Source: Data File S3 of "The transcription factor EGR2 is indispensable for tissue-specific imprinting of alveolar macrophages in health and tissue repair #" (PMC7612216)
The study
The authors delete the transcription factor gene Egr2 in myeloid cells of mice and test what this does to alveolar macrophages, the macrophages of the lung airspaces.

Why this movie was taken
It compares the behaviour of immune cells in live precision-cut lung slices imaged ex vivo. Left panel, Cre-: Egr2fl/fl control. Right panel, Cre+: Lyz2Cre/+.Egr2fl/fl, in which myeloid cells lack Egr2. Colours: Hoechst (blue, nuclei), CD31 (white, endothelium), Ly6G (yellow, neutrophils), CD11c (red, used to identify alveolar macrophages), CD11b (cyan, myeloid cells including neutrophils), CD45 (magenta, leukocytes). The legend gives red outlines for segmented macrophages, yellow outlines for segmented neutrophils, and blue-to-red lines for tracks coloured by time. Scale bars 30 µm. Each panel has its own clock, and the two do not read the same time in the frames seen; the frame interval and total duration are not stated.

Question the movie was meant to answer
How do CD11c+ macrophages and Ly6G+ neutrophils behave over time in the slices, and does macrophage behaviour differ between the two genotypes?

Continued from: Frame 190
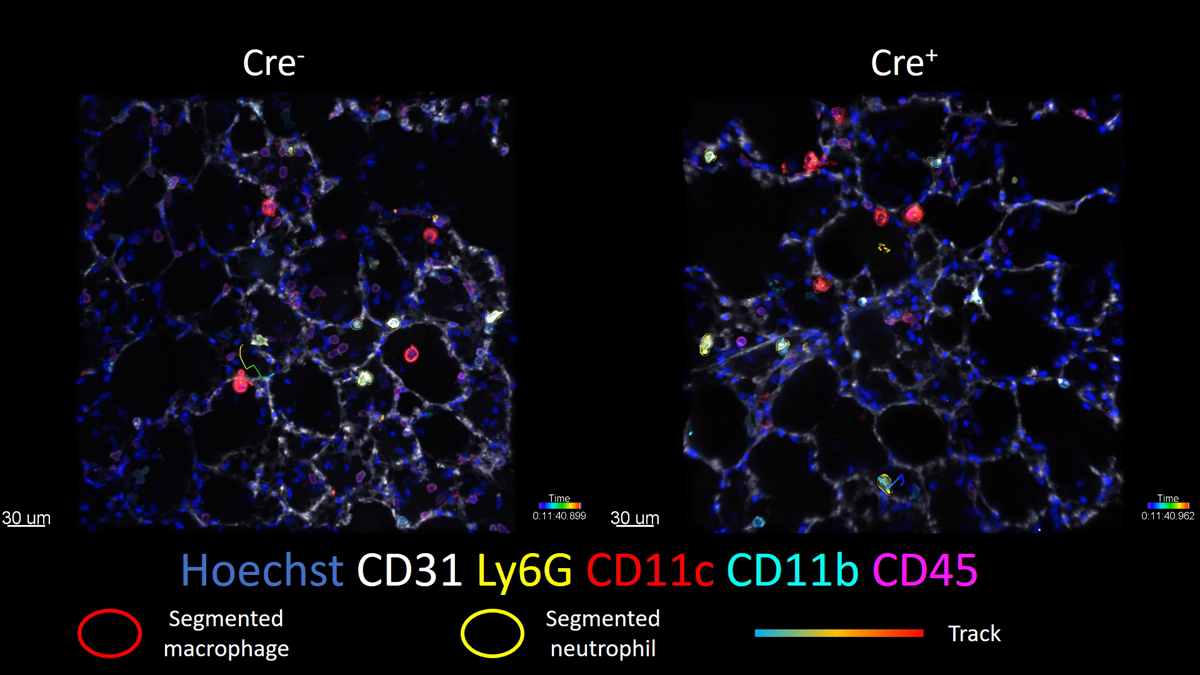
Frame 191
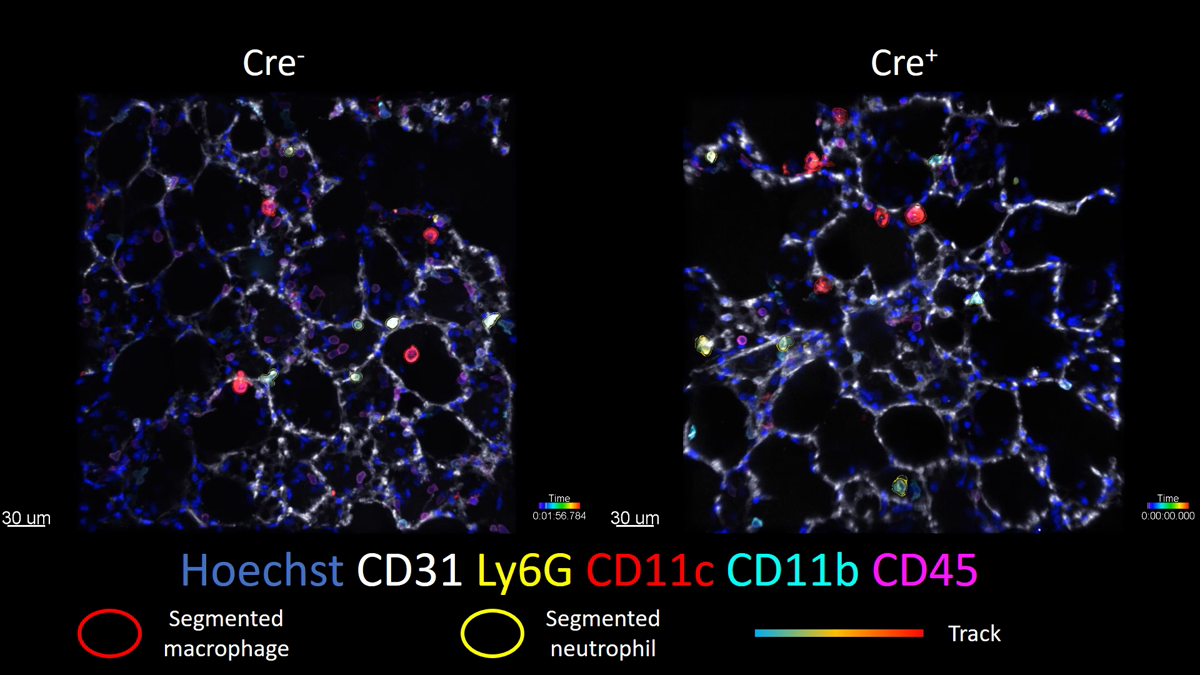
The recording has looped: both clocks return to their first values, so no cell has moved back, and the useful comparison is start against end. The control neutrophil that began beside the septal CD11c+ macrophage finished roughly 30 µm away, about 3 µm per minute net, whereas the Egr2-deficient cell with the kinked track ended only about 12 µm from its start. Their summed steps were similar, roughly 75-80 µm, partly inflated by shape change, so the Egr2-deficient cell was about as active but turned back on itself. The neutrophil in thick CD31-rich tissue ended almost where it began, so its effort went into shape change, probably because it was confined or held by adhesion.

Alveolar macrophages of both genotypes occupy the same sites at both ends, to within a micrometre or two, so Egr2 loss neither mobilised nor dislodged them. CD31 is brighter at the start because it faded steadily in both slices, probably by bleaching, not endothelial loss.

The control clock starts near two minutes, so its macrophages were followed for about 9.7 minutes, against 11.7 for the mutant. One well-tracked neutrophil per slice cannot establish a genotype difference.

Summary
The lung's gas-exchange surface hosts two phagocytes with different habits. Alveolar macrophages usually attend to the air side of the epithelium, while neutrophils move through capillaries and tissue when cued. In these slices, without blood flow, alveolar macrophages of both genotypes kept their sites to within a micrometre or two, from about 2 to 11.7 minutes in controls and 0 to 11.7 in mutants. Control cells also kept nearly fixed outlines; one large Egr2-deficient macrophage repeatedly spread and withdrew a thin veil of membrane.

Ly6G+ neutrophils reshaped throughout, but few travelled. One control neutrophil stretched along a septum by about 4.4 minutes, reached a macrophage with its tip at 6.4, lay against it from about 7.3 to 8.5, was clear of it by 9.3 and turned sideways by 11.7, ending roughly 30 µm from its start. An Egr2-deficient neutrophil reversed and turned repeatedly, in steps of up to 11 µm per half-minute, with a net displacement of about 12 µm. Others lengthened and contracted almost in place, probably through actin and myosin remodelling. CD11b+ cells not outlined as neutrophils also crawled in both slices. CD31+ vessels stayed put, so this was crawling rather than tissue drift. The recording then looped.

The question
The movie answers it partly. CD11c+ alveolar macrophages were sessile and neutrophils mobile or shape-changing, as shown by comparing control frames at 1:56, 8:28 and 10:57 with Egr2-deficient frames at 0:00, 7:50 and 10:49. I saw no genotype difference in macrophage displacement. There is a hint of a difference at the cell edge, which changed about two to three times more between images in four Egr2-deficient macrophages than in four controls.

That is neither proof of equivalence nor of a difference. There is one slice per genotype, sampled every 29 seconds for about ten minutes, and focus and the drawn outlines affect the edge. Alveolar macrophages are reported both to crawl [PMC12594175] and to be sessile [PMC12890529] in other preparations. Identity, phagocytosis and signalling were not tested. Neutrophil numbers are too small for comparison, and LysM-Cre also acts in neutrophils [PMC5705560].

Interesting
1. The control neutrophil passed a macrophage, apparently touched it for about a minute and left, while the macrophage stayed still. This could be brief sampling or simply passage through the tissue. I am confident of the approach and departure, but not of contact. Three-dimensional imaging with membrane and calcium reporters, compared with random encounter rates, would test it.

2. An Egr2-deficient macrophage kept extending a thin veil without moving. Predicted EGR2 targets in alveolar macrophages include adhesion genes [PMC11385099], so weaker anchoring of the edge is one guess; one unusually active cell, or drift in focus, is another. Confidence in the veil is good, in a genotype effect low. Many more cells, imaged with a membrane reporter, would decide.

3. Stillness was not shared by all CD11c+ cells, nor peculiar to macrophages. A dim CD11c+ CD45+ cell in the mutant's central tissue reshaped and reached toward its neighbours, and a control CD11b+ cell crawled roughly 10 µm to a neutrophil, whereas most CD45+ cells with little Ly6G moved no more than a few micrometres. Motility therefore probably depends on cell type and site; some still cells may be inactive in a cut slice. Lineage markers, viability dye and intravital imaging would help.

